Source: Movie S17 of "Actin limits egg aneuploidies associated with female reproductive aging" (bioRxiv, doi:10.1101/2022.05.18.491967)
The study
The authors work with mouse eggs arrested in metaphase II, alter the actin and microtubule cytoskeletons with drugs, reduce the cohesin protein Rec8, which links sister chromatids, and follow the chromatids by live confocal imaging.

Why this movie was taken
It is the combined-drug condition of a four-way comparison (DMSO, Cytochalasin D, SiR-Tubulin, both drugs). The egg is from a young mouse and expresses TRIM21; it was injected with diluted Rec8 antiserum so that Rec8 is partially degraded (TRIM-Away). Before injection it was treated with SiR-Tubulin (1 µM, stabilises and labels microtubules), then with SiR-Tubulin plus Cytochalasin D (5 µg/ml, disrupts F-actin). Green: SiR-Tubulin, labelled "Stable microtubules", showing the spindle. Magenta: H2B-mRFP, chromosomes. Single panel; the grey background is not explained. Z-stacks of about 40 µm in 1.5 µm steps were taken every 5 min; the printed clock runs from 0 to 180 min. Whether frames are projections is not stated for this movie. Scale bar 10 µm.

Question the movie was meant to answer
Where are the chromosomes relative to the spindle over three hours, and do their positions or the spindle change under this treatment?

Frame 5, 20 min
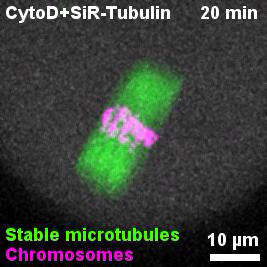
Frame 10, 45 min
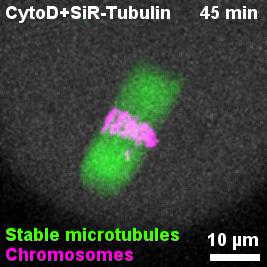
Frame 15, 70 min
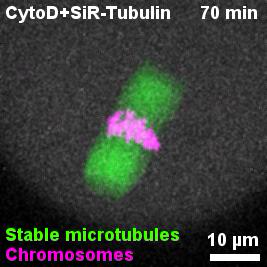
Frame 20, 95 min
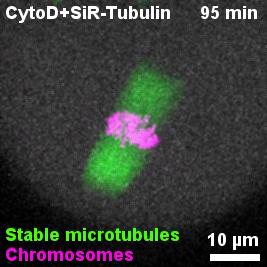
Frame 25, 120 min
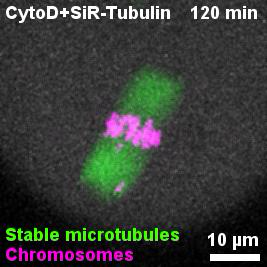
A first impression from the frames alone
One site on the plate gives a reversible excursion, then a lasting departure. Seen: a projection lengthens, retracts, detaches by frame 9, hovers and merges back by frames 14-15. A finger forms at nearly the same site from about frame 16, and a similar small body leaves for good from frame 21. Inference: a single pair may cycle between balanced and unbalanced attachment before cohesion finally fails, so chromatid loss would be a repeated contest rather than one release. SiR-Tubulin may allow recapture by slowing the pull. The element cannot be followed through the plate, so shared identity is unproven.

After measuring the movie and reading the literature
A chromosome piece strays, returns, then perhaps leaves
In one drug-treated mouse egg with weakened chromosome glue, a small chromosome piece comes off the central plate for about 25 minutes and rejoins it, and about 35 minutes later a piece of similar size leaves, apparently for good, from nearly the place of return; it may be the same piece, but the movie cannot prove it, and the paper already reports that such pieces often return.

Identity of a chromatid inside the plate, its attachment to microtubules, and depth cannot be tested in this movie, so what follows is a history of positions, once, in one egg.

At metaphase II each chromosome is a pair of sister chromatids pulled toward opposite poles and held by cohesin. Here cohesin was partly removed, actin disrupted and microtubules stabilised. Is chromatid loss one release or a repeated contest?

The described sequence is real. A projection lengthens at 30 min, shortens at 35 min, and is a separate body from 40 to 60 min, 3.6-4.8 um from the plate centre. It is joined to the plate at 65 min and almost flush at 70 min. No other separate object appears in the first 95 min. A finger grows from 75 min, detaches at 100 min and is 14 um away by 125 min.

Are the two bodies one? For: from 60 to 100 min finger positions form one unbranched chain with steps of at most 0.4 um, and only 11 of 85 fingers on that face start such a 7-frame chain. A competing finger was already visible beside the returning body at 65 min. Against: the first detachment was 2 um from the later departure; a random site has a finger within 0.6 um 42% of the time; the first departure would fall this near the return site by chance 20% of the time, and one of four departures 59%. The bodies are alike in size. I judge shared identity about 60% likely.

Returns are not special to this treatment. All 5 other movies opened show one, including 4 of 4 without SiR-Tubulin. The first reader's suggestion that SiR-Tubulin may allow recapture is therefore not needed; whether it helps is untested. Return followed by lasting departure occurs in 2 of 5. Position matches in S7 at most: there the earlier left body seems to have crossed to the right before merging. In S15 the sites differ by about 4 um.

The source paper owns the core. It counts realignment (about 62% in controls, 31% in Cytochalasin D), and Fig. S4a and Movie S6 mark two rounds of separation and realignment in one egg. The published version, the nearest paper opened, mentions chromatids cycling between sides. I found no count of returns for the double-drug condition and no test of whether returned chromatids are lost more often.

The verdict is a true observation and a new case of a known kind. What remains is a question these movies cannot answer: is realignment a rescue or a pause? Labelled centromeres, full volumes and faster imaging would decide.

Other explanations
1. Two neighbouring chromosomes, one straying and returning, another leaving (about 35%). For: crowded fingers, equal sizes, a further body leaves from about 1 um away at frames 24-26. Against: unbranched chain.
2. The body left and re-entered the imaged depth without merging (about 5%). For: not stated whether this movie is a projection. Against: detached bodies stay visible for many frames, and the return passes through a joined finger in frame 14.
3. Plate roll or tilt making a fixed finger look detached (included in the 5%). For: lower-face features drift left before about frame 20 and right later, so the chain's drift may partly be roll. Against: the left part of the face does not follow; a clear dark gap in frames 9-13.
4. Noise or display artefact. Rejected: five consecutive frames, 44-68 px, no other separate object in frames 1-20.

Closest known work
PMC9858517 (opened, passages read) is the nearest: the published version of the source. Same: realignment of scattered chromatids, less often with Cytochalasin D, and some chromatids cycling between sides (Movie S15). Left as new: one possible return-then-loss history in the double-drug condition.
PMC6168270 (opened, passages read): fly embryos; still-joined chromatids oscillate after partial cohesin removal, likened to single chromatids cycling through attachment and detachment. Different cell; no return-then-loss history found in the passages read.
PMC12618256 (opened, passages read): Rec8 degradation in mouse eggs, single chromatids and scattering counted; no realignment history found in passages read.
PMC3149067 (not opened, search opening only): scattering in long metaphase arrest.
PMC6680117 (not opened, search opening only): correction of faulty attachments in mouse eggs.

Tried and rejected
Body size as an identity mark: no use, all alike. Correcting for plate roll by cross-correlation: shifts inconsistent, no co-rotating frame could be built. Opposite-face sister at frames 9-14: upper fingers are always present, uninformative. SiR-Tubulin as the requirement for recapture: rejected by returns without it. S7 as a clean same-site repeat, as my first draft had it: withdrawn, because the left body vanishes as a second body appears on the right (frames 6-8). Event counts in S7 and S15 after about 100 min: too many bodies to link.

